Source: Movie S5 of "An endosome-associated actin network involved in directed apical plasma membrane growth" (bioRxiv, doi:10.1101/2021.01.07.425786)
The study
The authors image tracheal terminal cells in living Drosophila embryos. Each cell elongates while its apical plasma membrane grows inwards to form a subcellular tube. They ask how tube growth is coordinated with growth of the whole cell, and test the parts played by late endosomes and actin.

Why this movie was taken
To compare control cells with two perturbations, shown in sections introduced by title cards (the first reads "1. Control cells"). The caption lists control, Vha100R755A (a dominant negative vATPase subunit that blocks endosome acidification) and wash-IR (RNAi against Wash, an activator of Arp2/3 actin nucleation). All constructs are driven in tracheal cells by btl-gal4. CD4::mIFP (cyan) labels plasma membrane and late endosomes; Utr::GFP (shown red) binds F-actin. In the sampled image frame, panels are merge, CD4::mIFP, Utr::GFP from left to right, with a clock in minutes and a 5 µm scale bar. The frame interval is not given.

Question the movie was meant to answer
How are membrane, vesicles and F-actin distributed as the cell and tube develop, and does anything differ between conditions?

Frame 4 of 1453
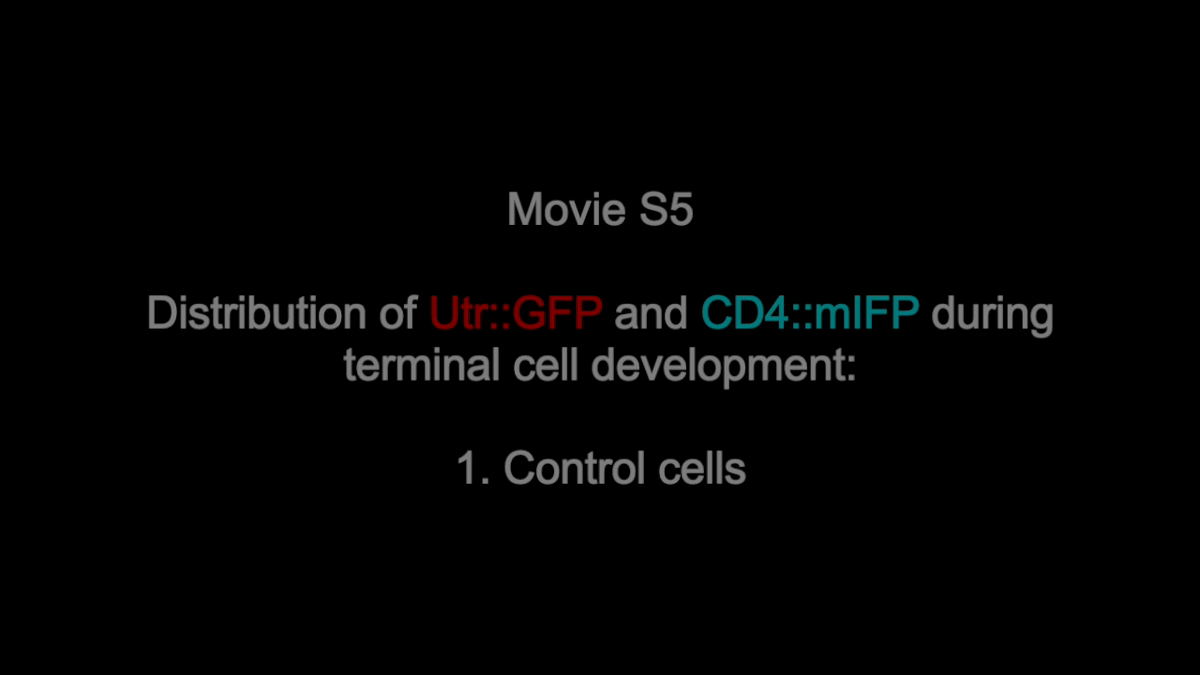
The tracheal terminal cell of the Drosophila embryo is a single cell that builds an air tube inside itself. As it migrates out from its branch, its basal plasma membrane extends at the leading tip, where filopodia probe the surroundings, while its apical membrane grows inwards from the junction with the neighbouring stalk cell to line a subcellular lumen. Both surfaces must gain membrane together, so the cell needs to coordinate trafficking with its cytoskeleton. From other work, actin is known to be concentrated at the growing tip and around the tube, and late endosomes are known to handle apical membrane material in these cells.

The experiment follows CD4::mIFP, which reports plasma membrane and late endosomes, alongside Utr::GFP, which reports F-actin. It then asks what changes when vATPase-driven endosome acidification is blocked, or when Wash is depleted. Wash activates Arp2/3, typically on endosomes, so its loss would probably reduce the branched actin assembled there.

No cell is visible yet: the opening card only announces control cells, so the state of tube and tip cannot be judged. These unperturbed cells will set the baseline for membrane, vesicle and actin distribution against which both perturbations must be read.

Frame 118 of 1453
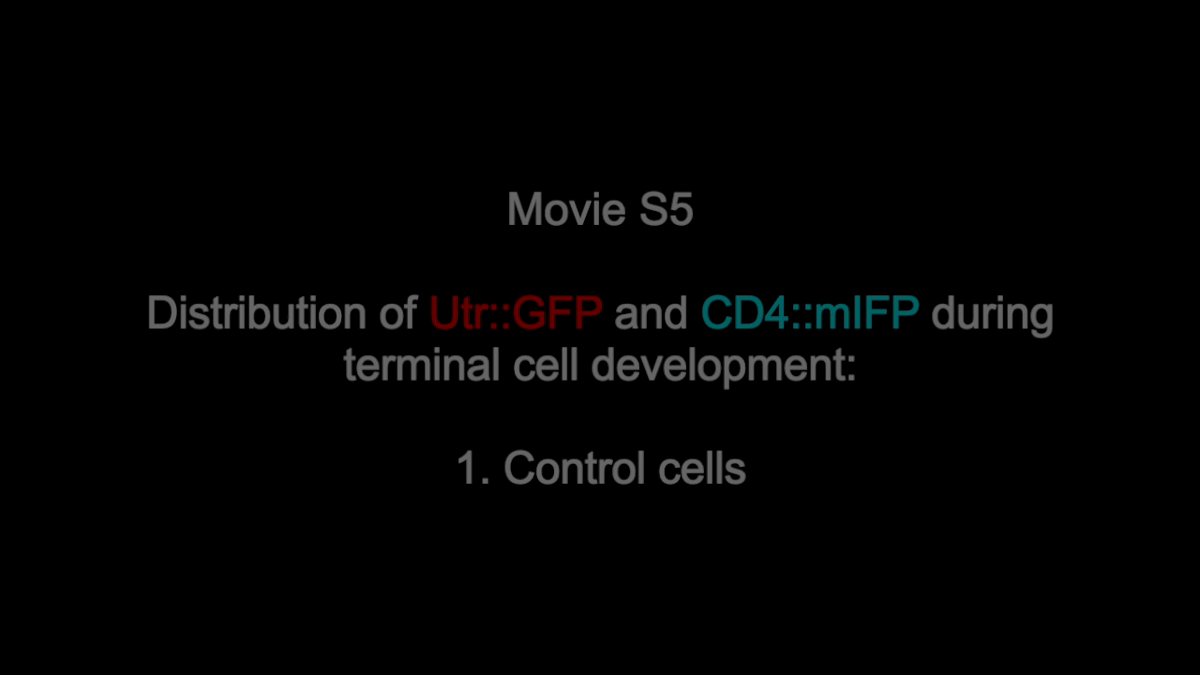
The control terminal cell has still not appeared, because the title card fills this whole interval, so nothing can yet be said about its membrane, vesicles or F-actin. No developmental time has been recorded either.

The useful reading to prepare is how the two reporters will separate the cell's compartments. CD4::mIFP should mark the basal surface, the membrane lining the tube and late endosomes together, so these must be told apart by shape and position: outline, internal line or discrete puncta. Utr::GFP binds F-actin wherever it assembles, so it cannot by itself distinguish Arp2/3-branched actin made through Wash from actin in filopodia or the cortex. Actin lying on or beside CD4-positive puncta in control cells would be consistent with assembly at late endosomes, and that is the pool Wash depletion would be most expected to reduce.

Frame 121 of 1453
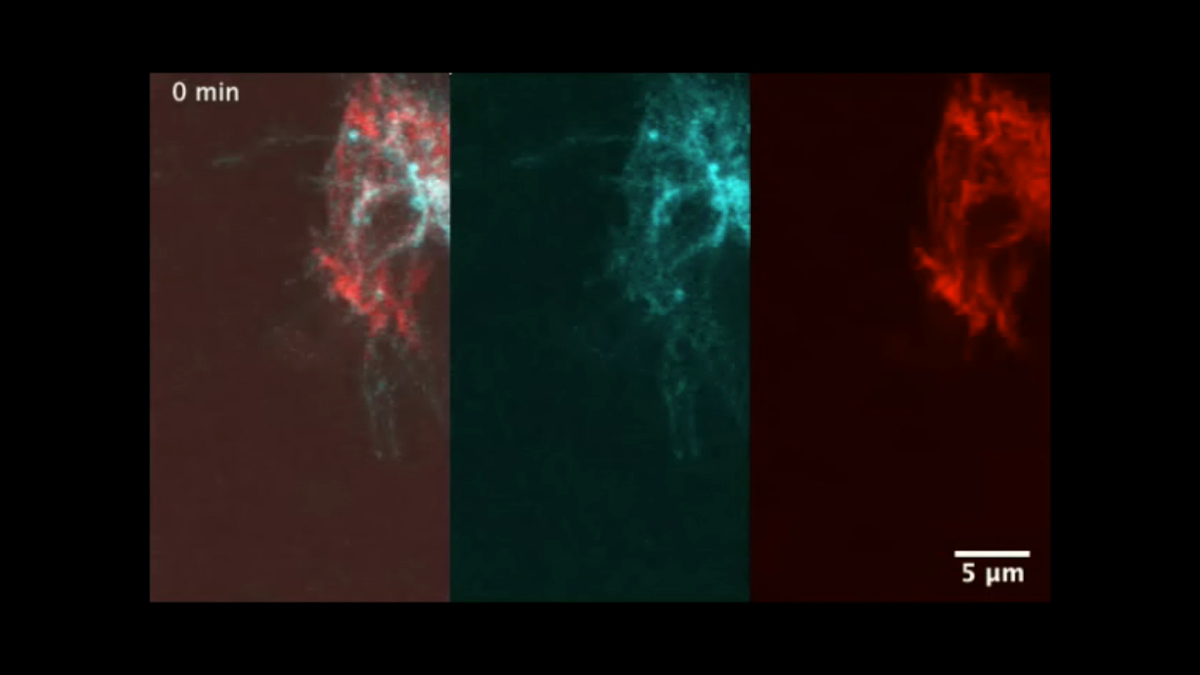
At 0 min the control terminal cell is still short, and it is already polarised for outgrowth. Utr::GFP shows dense, ragged F-actin bundles at the leading end, and thin CD4-positive filopodia reach several micrometres beyond them, with another long one leaving the cell's side. The filopodia carry little visible Utr::GFP, probably because their few filaments fall below the display range rather than because they lack actin.

Tube growth has probably already begun. A thick CD4 arc leaves an intense CD4 patch, probably apical membrane at the stalk-cell junction, and bends around a dark oval about 5 µm across, probably the nucleus. In other control cells of this study, the tube starts as just such an arch beside the nucleus, although endoplasmic reticulum carrying new CD4 could add to the rim here. Bright CD4 puncta beside the patch and further forward are candidate late endosomes. Actin surrounds the one near the tip, beyond the arc, but a single time point cannot show whether it assembles there.

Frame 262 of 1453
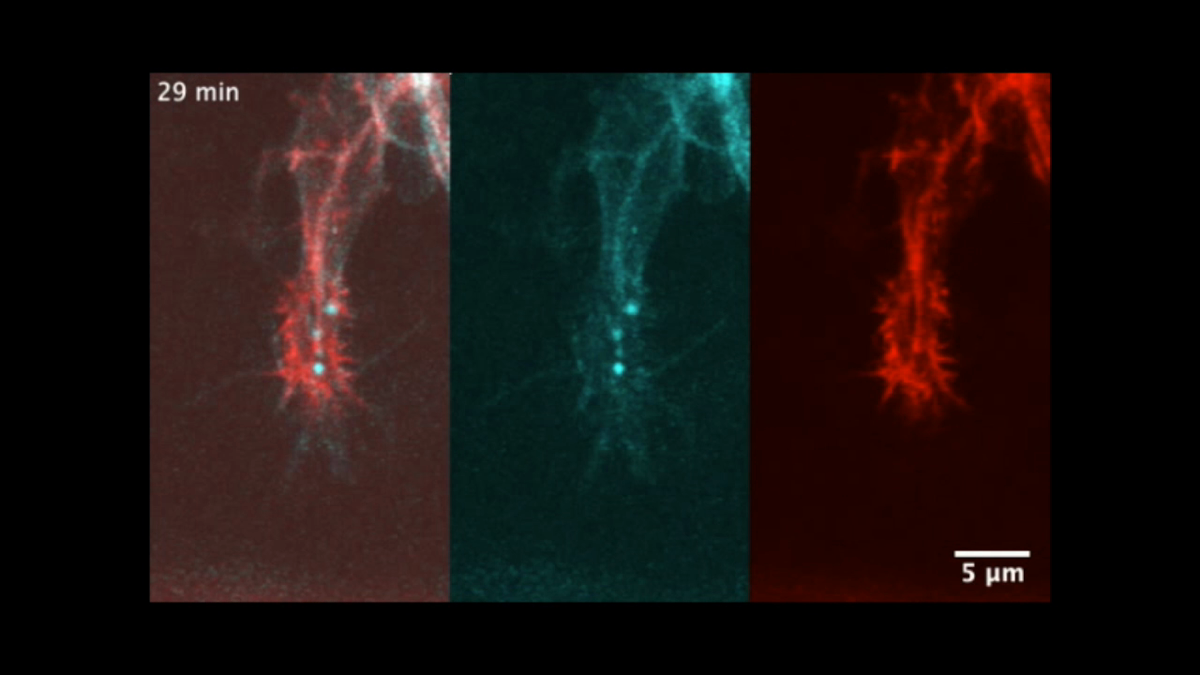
The control terminal cell has changed over 29 min from a broad, short body into a slender process, with its probable tube growing inside. The actin-rich tip advanced about 4–5 µm, and the region behind it narrowed. The arc from the stalk-cell junction opens out, and from about 10 min a CD4-positive line with accompanying Utr::GFP runs along the cell axis. By 19 min it is a straight track toward the tip, as expected for apical membrane sheathed in actin. Folded cell edges could add to it.

Bright CD4 puncta, probably late endosomes, run ahead of the tube. Small ones sit at the inner edge of the tip actin in the first minutes. From 18 min one bright punctum persists inside the tip meshwork, at first about 4 µm beyond the track's visible end, and by 29 min three are nearly aligned there. In other work, CD4 vesicles at this position carry late-endosomal markers and probably arise from apical membrane (PMC7429744). They could hold material retrieved from the tube, but no such flow is resolved here. Filopodia keep turning over: the long leading ones of 5–24 min are now shorter and fainter.

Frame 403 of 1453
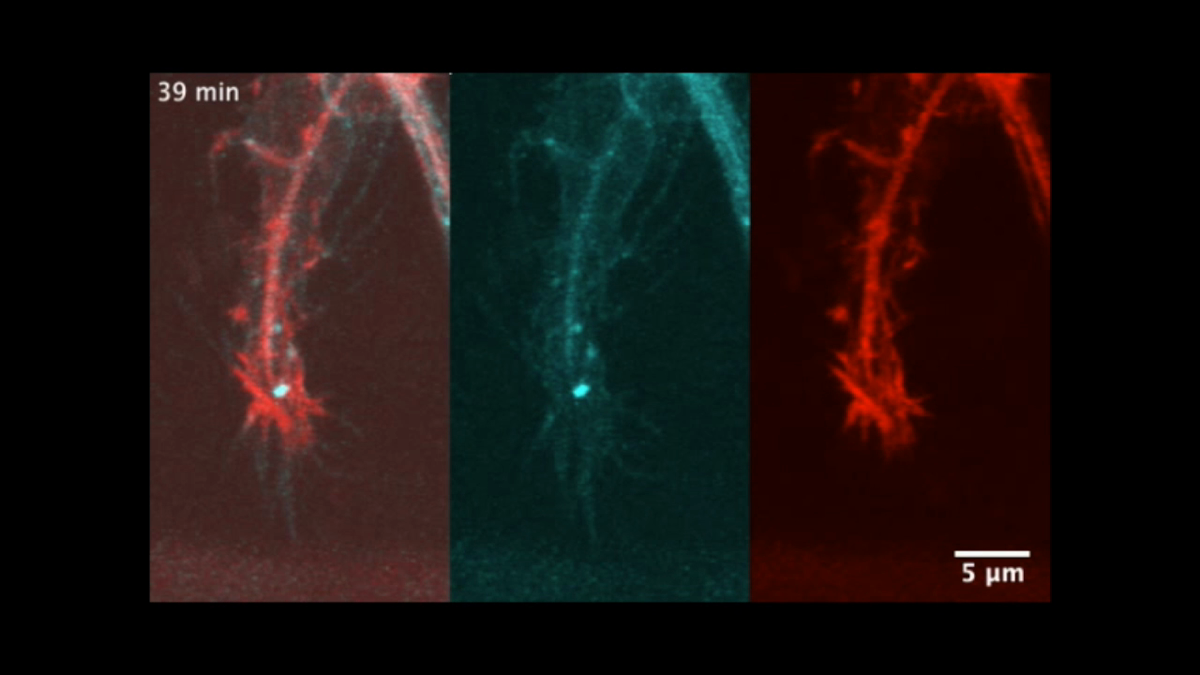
The control cell now has an actin-lined axis that joins its tip to its stalk end, with its largest probable late endosomes where the axis meets the tip actin. By 32 min, where the authors pause and place an asterisk, three or four CD4 puncta are packed in a row at the distal end of the CD4-positive track, and the Utr::GFP core runs almost into the tip meshwork. At 34 and 39 min one punctum dominates, flanked by weaker ones behind. The endosomes may have fused, dispersed or left focus, which this sampling cannot distinguish.

From 29 to 39 min the actin-rich tip advances about 3 µm, and the leading punctum about 1.5 µm, staying just ahead of the visible track. The core becomes thicker and more continuous, strengthening the tube reading. Such a position would suit endosomes that help couple tube and tip actin, but co-movement does not prove this. The tip actin meanwhile reorganises from a narrow band into coarse bundles, with filopodia still extending ahead.

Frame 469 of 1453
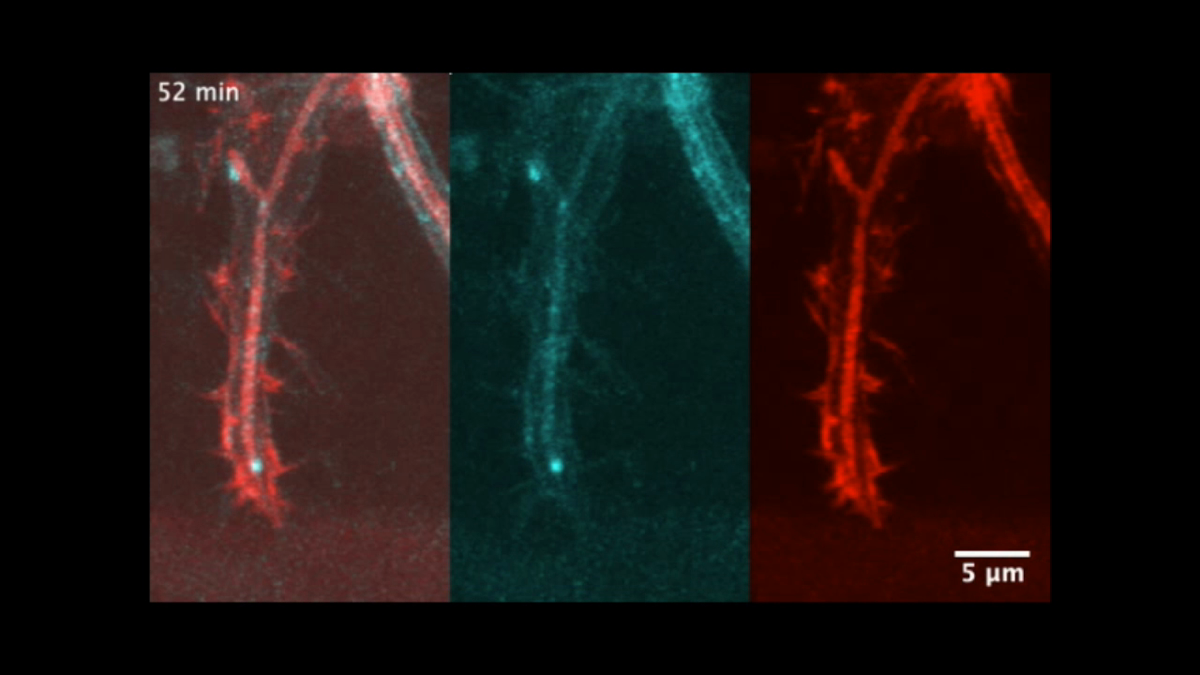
The control cell and its tube lengthen together, the tube end keeping pace with the leading actin. From 39 to 52 min the actin-rich tip advances about 5 µm, of which roughly half could be bodily displacement, since the fork nearer the stalk also shifts. Whenever a bright CD4 punctum marks the tube end, it lies about 3–5 µm behind the tip.

That constant spacing hides endosome traffic. CD4 puncta spread apart around 43 min, and at 45 min the brightest lies about 7 µm behind the leading actin. A punctum, probably this one, then advances about 4–5 µm by 48 min while the tip advances about 2 µm, and it holds the tube end to 52 min. Probable late endosomes are therefore delivered there rather than permanently attached. In other work, CD4 vesicles also travel tipward faster than the tube elongates (PMC7429744). A weaker punctum moves about 5 µm toward the stalk between 46 and 48 min.

Tip actin becomes a narrower sleeve, and strands flanking the core probably mark the basal cortex. The side arm straightens into a fork with its own actin core, and a CD4 punctum appears at its end at 52 min, so it is probably a second tube branch, of the kind other control cells of this study sometimes make.

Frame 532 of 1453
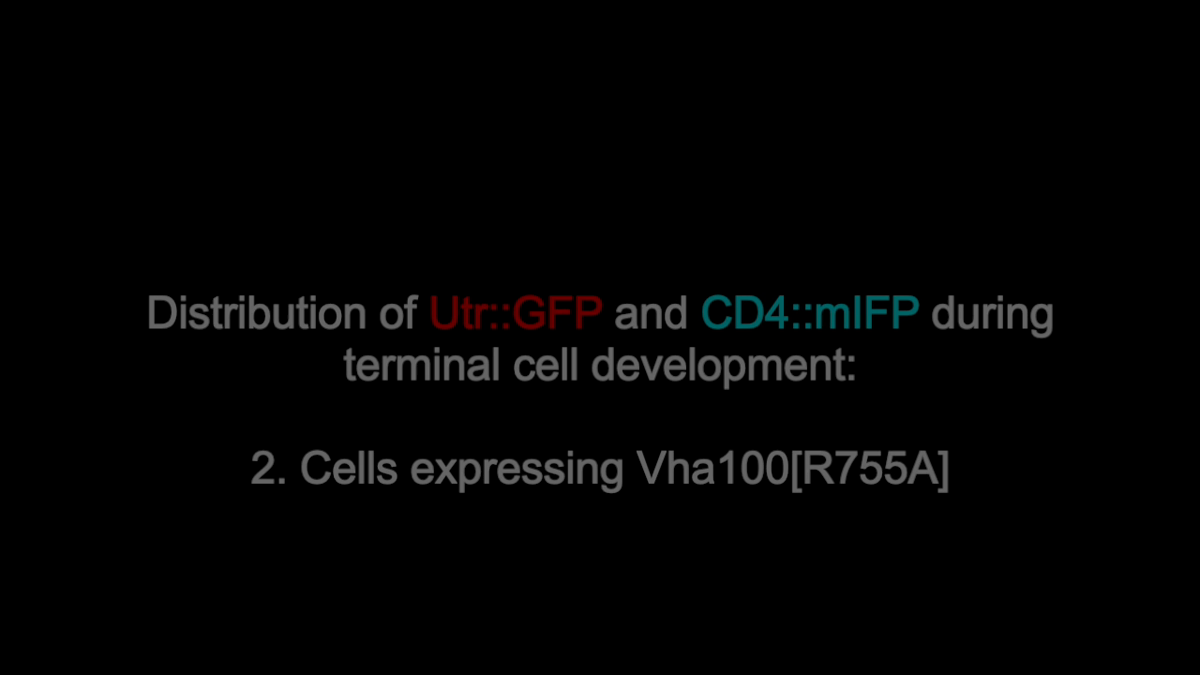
The control cell did nothing new here: its record is held at 52 min and then ends. It sets the baseline of an actin-lined axis, probably the tube, that lengthens with the cell and ends in a CD4-positive punctum about 4 µm behind the leading actin.

The next cells express Vha100R755A, which changes an arginine in the vATPase's membrane sector that is needed for proton transport. Mutant subunits probably replace normal ones in the pump, leaving endosomes poorly acidified. In other cells, this impairs endosome maturation, cargo sorting and degradation. If the tube depends on membrane passing through late endosomes, CD4 might accumulate in larger or misplaced vesicles, and the tube might lose its alignment with the tip. Brighter puncta alone could simply mean that CD4 is degraded more slowly, so vesicle position, tube course and Utr::GFP organisation will be more informative. No mutant cell is visible yet.

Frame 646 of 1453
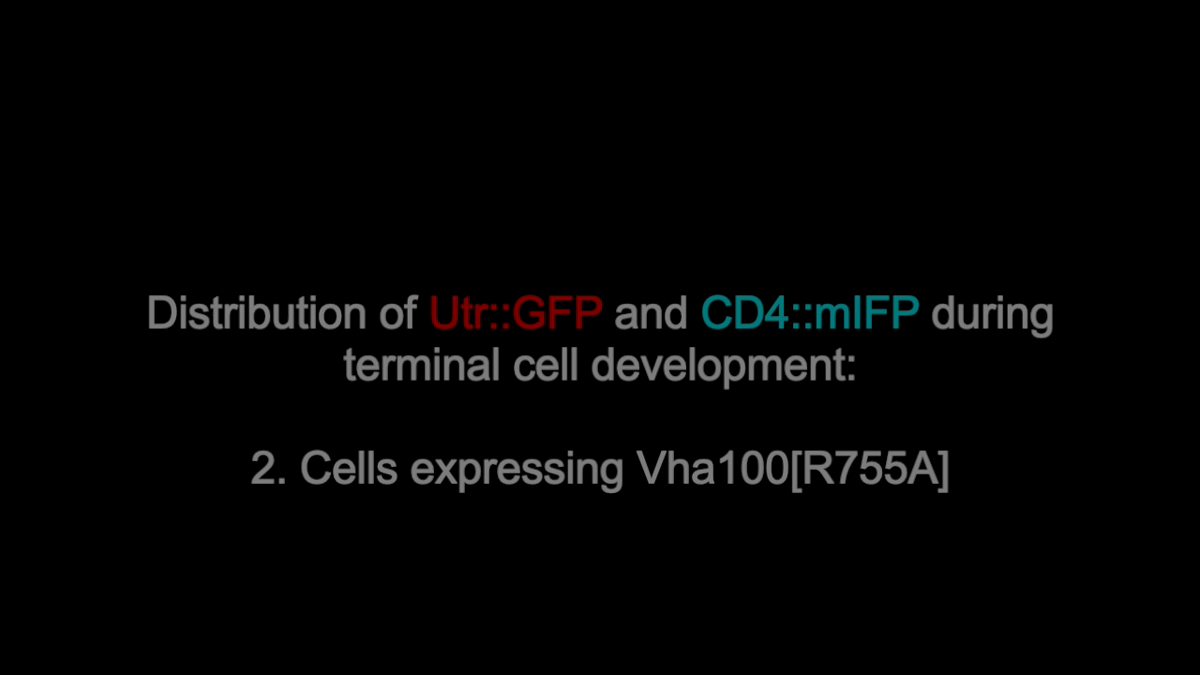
The Vha100R755A cell has not appeared yet, because the title card fills this interval, so its tube, endosomes and actin still cannot be compared with the control.

When it does appear, two features of the experiment will limit the reading. The btl-gal4 driver is active across tracheal cells from early stages, so the stalk neighbour also carries the mutant subunit, and the terminal cell may have had poorly acidified endosomes before its clock starts. A defect at 0 min could therefore have arisen earlier, or in the neighbour. Utr::GFP binds F-actin in the cytosol, so losing endosome acidity should not directly alter its fluorescence. A redistribution of that signal would more probably reflect actin itself, perhaps because altered endosomes no longer recruit or position actin regulators normally.

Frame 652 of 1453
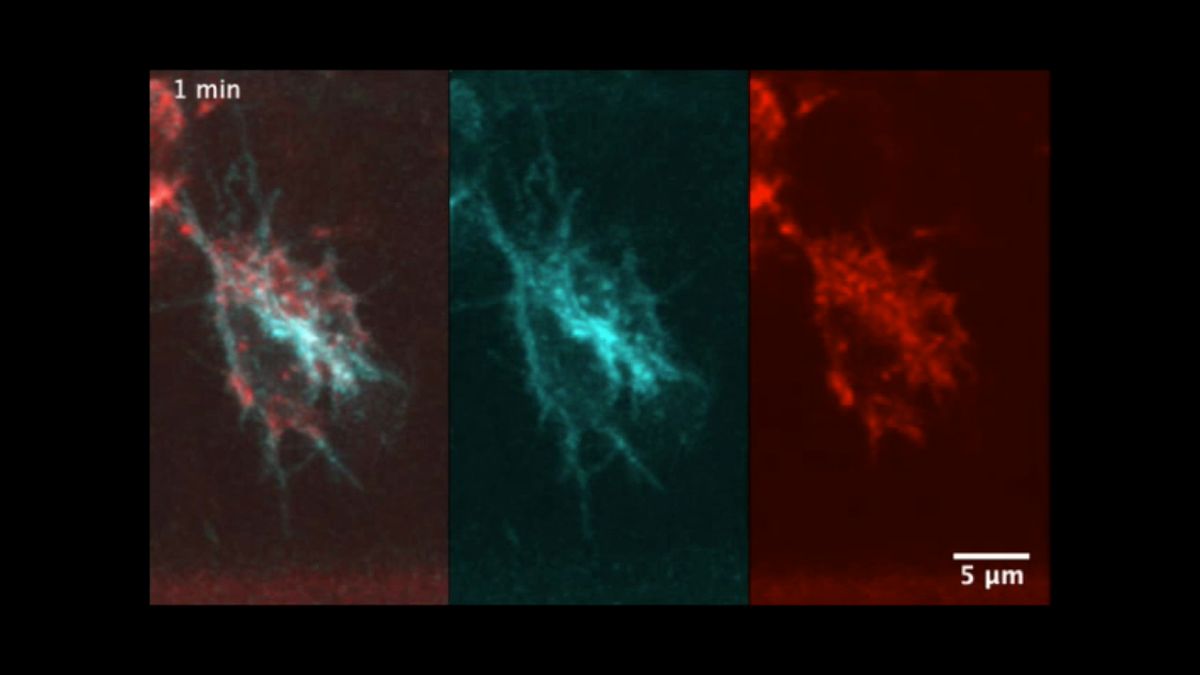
The Vha100R755A terminal cell can still polarise and send out protrusions at 1 min, so the mutant subunit has not abolished basal outgrowth. CD4-positive filopodia leave several sides, the longest reaching about 5–7 µm from the narrow end beyond the nucleus, and again carry little visible Utr::GFP. A thin extension with bright actin patches leaves another corner. It could be a contact with a neighbouring tracheal cell rather than the stalk, because the intense CD4 on the opposite side looks more like the control's stalk-cell junction.

Inside, CD4 concentrates in an irregular band about 8 µm long, running from that intense region past a dark space that is probably the nucleus, where control tubes also begin. Small puncta lie in and around the band, which could combine crowded endosomes, early apical membrane and overlapping cell folds, so no distinct tube can be traced. Utr::GFP forms a ragged meshwork across much of the body, with a smaller group near the long filopodia, whereas control actin was densest at the leading end. Impaired endosome acidification might explain both patterns, but cell stage or viewing angle could too, so the test is whether an aligned track forms and where it points.

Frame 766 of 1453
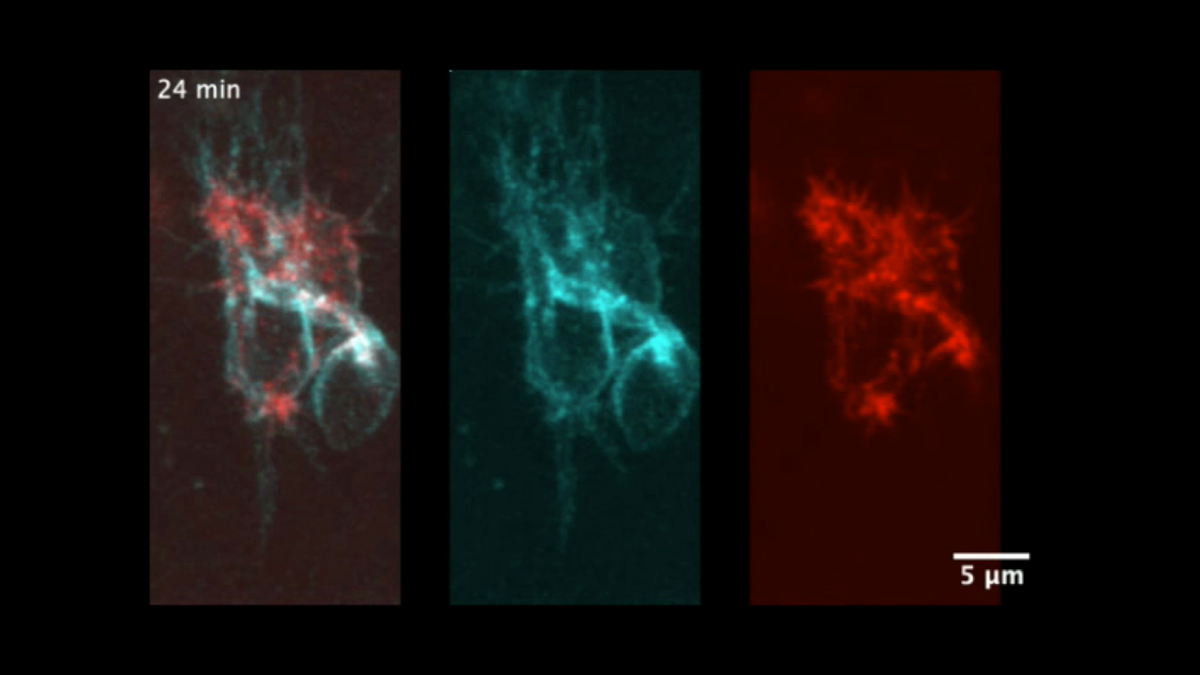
The Vha100R755A cell still forms an aligned internal membrane track, so blocking endosome acidification has not prevented this early step. The ragged CD4 band resolves by 12 min into a line about 11 µm long, starting at a bright CD4- and actin-rich focus, probably the stalk-cell junction, beside a rounded neighbouring compartment. The thin actin-bright extension on the far corner is gone by 9 min.

The cell now has two outgrowing ends. The track points toward a broad one, where many filopodia and increasingly dense actin lie, while a narrower one beyond the nucleus keeps a smaller actin patch and a long filopodium. Judged from the position of the stalk, the narrow end is where the control cell grew. The tube may thus be heading away from the usual direction, although control tubes also begin by arching sideways past the nucleus.

From 12 to 24 min the probable tube bends but does not lengthen. CD4 puncta are scattered ahead of it, without a persistent dominant one. Actin meanwhile clears from around the nucleus and gathers at both ends, mostly the broad one. Basal polarisation therefore proceeds, but whether tube growth is lagging or misdirected needs longer observation, since the control's stage may not match.

